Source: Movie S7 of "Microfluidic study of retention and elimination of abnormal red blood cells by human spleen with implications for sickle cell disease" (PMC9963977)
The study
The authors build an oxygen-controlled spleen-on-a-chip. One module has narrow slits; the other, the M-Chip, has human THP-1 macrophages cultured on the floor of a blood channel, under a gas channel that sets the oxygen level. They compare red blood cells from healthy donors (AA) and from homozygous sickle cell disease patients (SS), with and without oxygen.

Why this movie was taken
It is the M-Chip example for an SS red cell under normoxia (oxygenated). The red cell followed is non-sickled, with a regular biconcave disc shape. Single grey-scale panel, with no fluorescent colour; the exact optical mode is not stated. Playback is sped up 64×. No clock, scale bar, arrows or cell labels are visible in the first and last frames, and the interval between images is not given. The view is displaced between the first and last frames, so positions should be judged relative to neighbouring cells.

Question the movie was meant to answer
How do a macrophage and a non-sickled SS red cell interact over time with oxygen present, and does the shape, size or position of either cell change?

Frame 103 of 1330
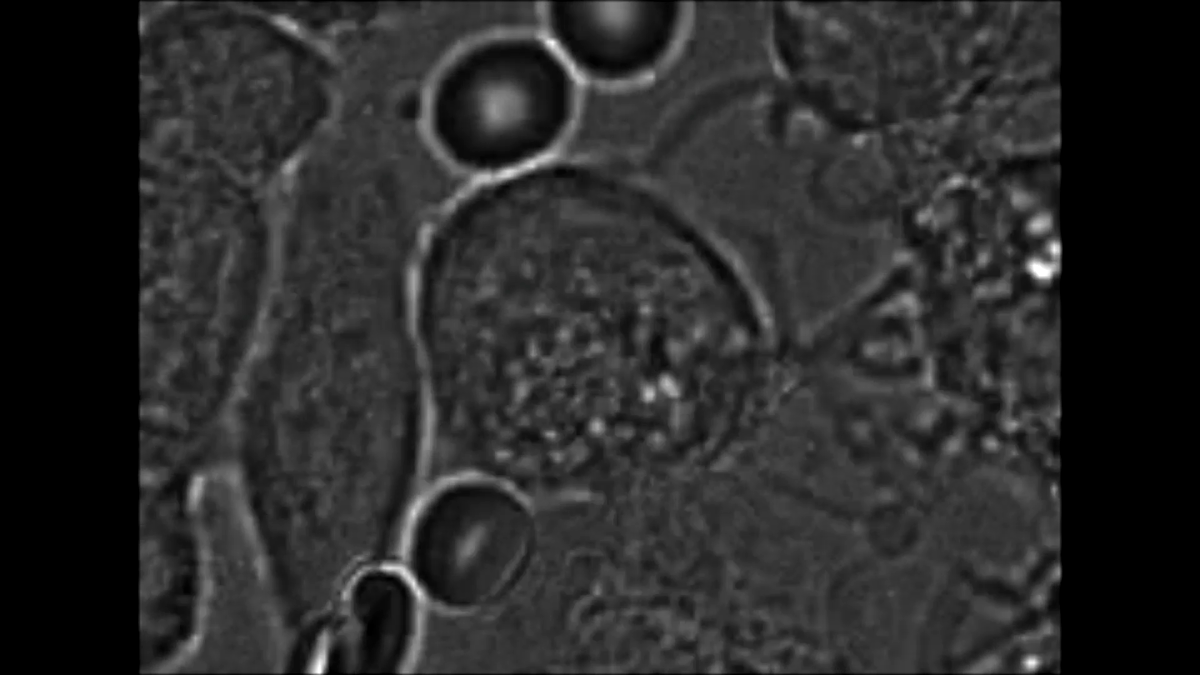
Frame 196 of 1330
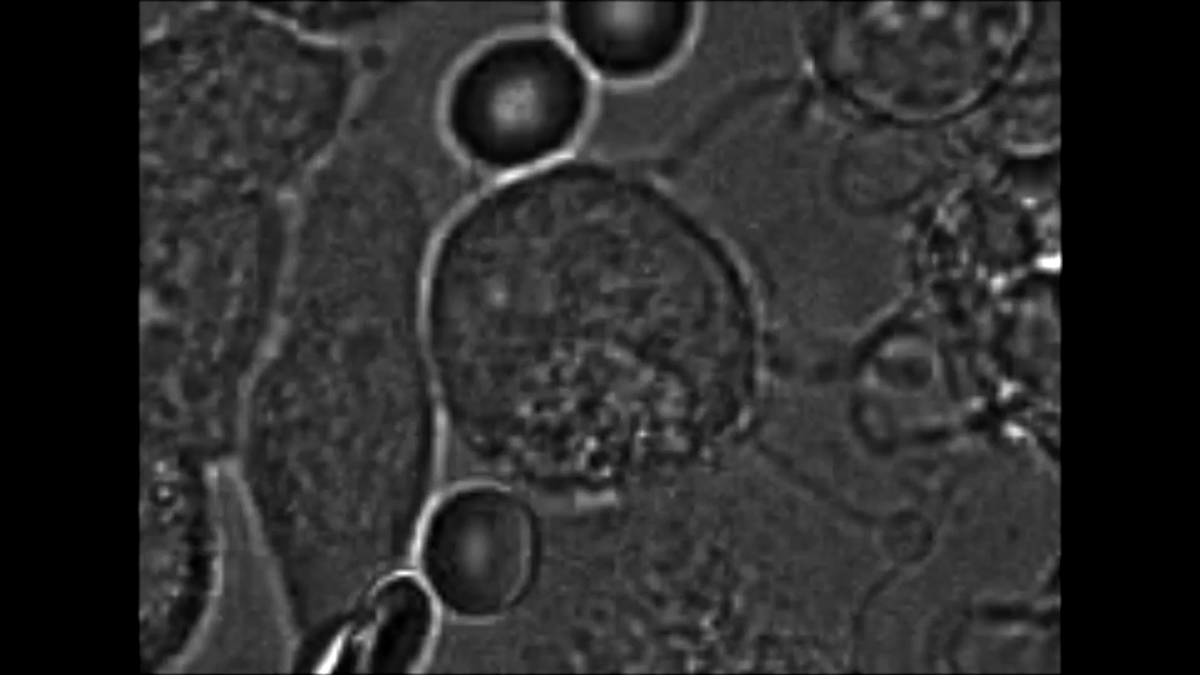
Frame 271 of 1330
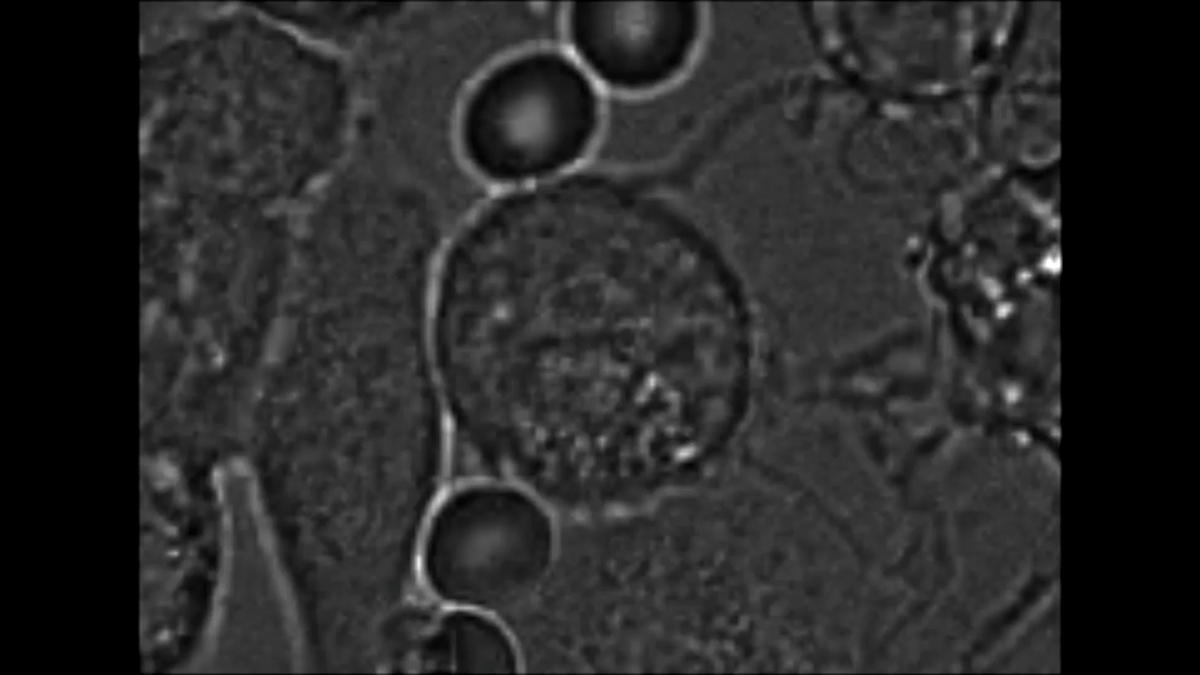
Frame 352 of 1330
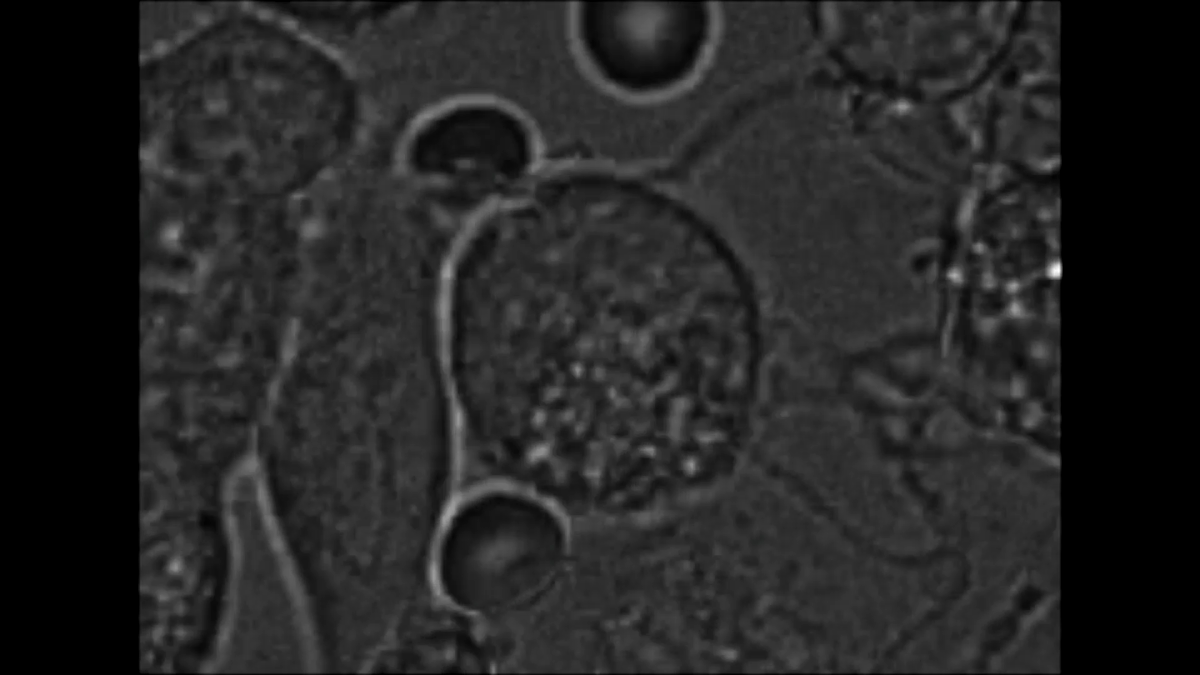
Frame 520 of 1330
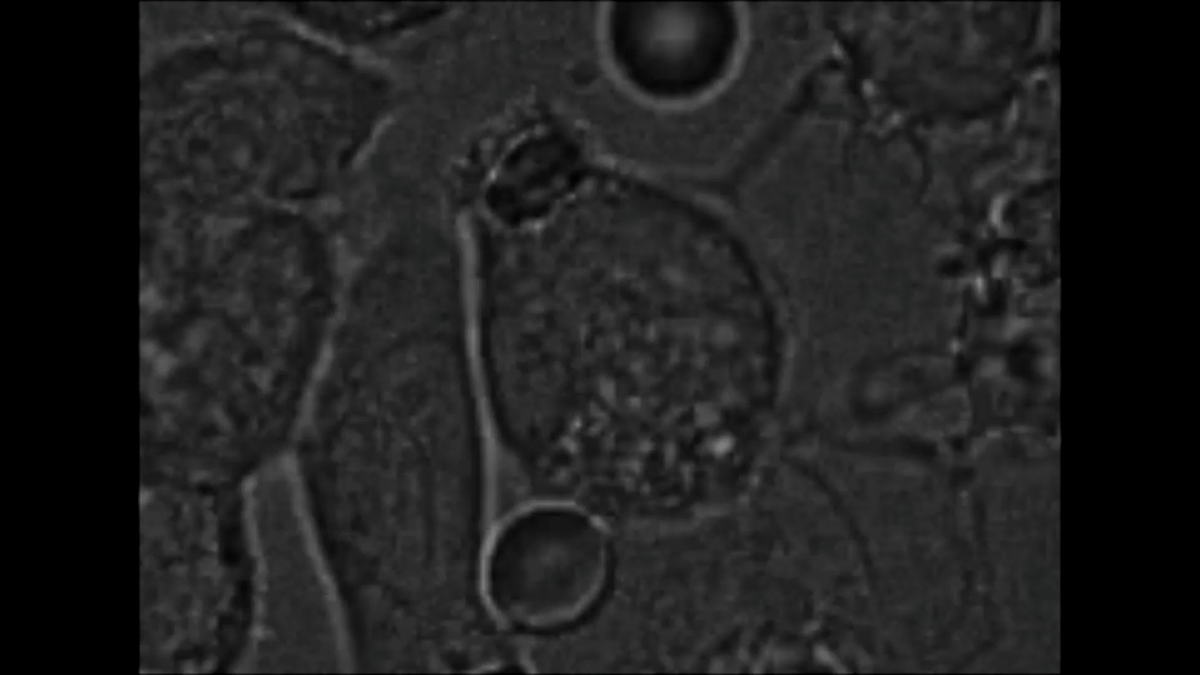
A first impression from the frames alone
Capture opens with the whole disc folding, not with a visible cup rising around it. After a long contact as an ordinary dimpled disc, the red cell's dimple narrows to a sharp slit running toward the contact (frame 304). By 342 it is a dome with a ragged contact side. A slit reaching across the cell suggests that rim points are drawn together and the thin disc buckles, so the target folds before membrane covers it. Uptake is usually drawn as a cup advancing over a passive target. An oxygenated, soluble-HbS cell may be easy to eat because it can fold, which a stiff sickled cell could not do. The slit and dome are seen; the pinching force is inferred. Rotation toward edge-on could mimic the slit.

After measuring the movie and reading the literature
Red cell pinched, then folded, before being eaten
In one filmed sickle-patient red cell with oxygen present, the disc is drawn in at its contact with a macrophage, appears to fold, and shrinks to a small ball before any macrophage membrane is seen around it; the paper already reports this step as "pinching and pricking", and red cells that skip it are not eaten more slowly.

Two tests that would settle this cannot be run on a flat bright-field movie: 3D imaging to separate fold from tilt, and a label to show that no thin cup is present. The repeat test came out weak. Of three non-sickled discs followed, one shows a slit across the cell.

That one is in this movie. An oxygenated sickle-patient red cell rests on a macrophage as an ordinary disc. Its dimple becomes a wedge with the narrow end at the contact (frames 298-301), a bright slit (304-310), a kidney shape notched toward the macrophage (322-328), a dome (331-352) and a small dark sphere. No macrophage membrane is seen around it until later. Area falls 34% in 27 frames, then partly recovers to a net loss near 26%, as the outline takes in contact material.

Tilt is the main rival. The movie's lower red cell turns edge-on; its bar stays within 10° of the long axis in 22 of 22 frames and it returns to a round disc. The upper cell's slit starts 56° off, and it does not return. But early axis loss is small and unequal, the slit later aligns with the long axis, the cell shifts, and the control needed a different mask. Some tilt is likely; tilt alone is not.

Other movies give one cell each. S9 and S10 show contact-side indentation, then shrinkage, without a full slit. S8, irreversibly sickled but oxygenated, develops a line across it and doubles up. S11, hypoxic and sickled, is enveloped while still elongated, and S12, heated, is already round. Pinching therefore appears in 3 of 5, a full-width fold in 1 of 5. S8, S11 and S12 were judged by eye.

The proposed benefit is contradicted. Hypoxic sickled cells, which mostly skip this step, are engulfed in 5.2 min against 20.9 min; heated cells are no faster; the S9 cell was pinched yet not internalised by 50 min. These groups differ in more than stiffness, so stiffness itself is untested. Softer beads also fail more often.

The source paper reports the event: the macrophage pinches the membrane, pricks and bursts the cell into a spherocyte, and then extends the cup. Fig. 4A prints this wedge as "Pricking". What remains is geometric: in one cell the dimple closes to a slit and the disc appears to fold. The force is inferred.

Verdict: sequence confirmed in one cell; its order is already published; the ease-of-eating claim is not supported.

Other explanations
1. Tilt edge-on alone. For: the lower cell shows a similar bar when tilted; unequal early axis loss; convergence by 319; the cell shifts position. Against: wedge at the contact, slit 34-56° off the long axis at 301-310, kidney notch, no return to a disc. About 15% as the whole account; partial tilt likely.
2. Focus, drift or display. For: image looks filtered; slit saturates. Against: the neighbouring red cell in the same frames keeps a round outline and soft centre, except small bright spots at 307 and 313. About 3%.
3. Local indentation only (the paper's semi-conical synapse), with no whole-disc fold. For: S9 and S10 look like this. Against, in S7: the slit reaches most of the way across. About 25%.
4. Transparent cup already squeezing the disc. Bright-field cannot exclude it; about 20%. It can coexist with a fold.
5. Bursting or membrane loss first. The sphere stays dark (mean grey 18, against 36 before), so haemoglobin loss is not evident. The fold at 301-322 comes before the shrinkage at 358-370, so this is a later step.
6. Foldable is easier to eat. Against: hypoxic sickled cells, most of which skip the step, enter in 5.2 min (n=26) against 20.9 min (n=26); heated spherocytes 23.7 min (n=5), not different; the S9 cell was pinched yet not internalised by 50 min. Caveat: these groups differ in more than stiffness. Its other half, that a stiff sickled cell cannot fold, fits S11 (1 of 1), but the irreversibly sickled S8 cell folds under oxygen. S8 does not test polymer stiffness.

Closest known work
Nearest: PMC9963977, the source (opened). Same event, order and rigidity contrast. What is left as new is only that in this cell the dimple closes to a slit and the disc appears to fold.
PMC8585483 (opened): macrophages squeeze soft IgG beads into dumbbells, nibble or pop them; soft targets fail more often; cites Swanson 1999 for red cells squeezed into lobes by two macrophages. Differs: opsonised beads, squeezing inside a cup.
PMC13696960 (opened): model paper; cites Sosale 2015 that stiffer targets are engulfed despite CD47, which opposes the ease claim. Sosale (PMC4296014) could not be opened.
PMC12716991 (abstract only): low target tension favours trogocytosis over phagocytosis.
PMC12998087 (abstract only): macrophages bend flexible fibres to take them in; different target.

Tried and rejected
The target's outline method failed on the edge-on lower cell (fragments at 391-406, no object at 361-388), so bar-plus-rim masks were used; bar fragments in some frames are short (32-54 px). The S10 outline jumps at 257-305 where rim and halo merge, so only before and after areas are used. S8, S11 and S12 were judged by eye, not measured. My S8 crop cut the cell's lower edge and my S12 crop cut the top of the cell in many frames, so both rest also on the overviews. Volume was not claimed: the movie has no scale. Searches found no report of this fold, within the open collection only.

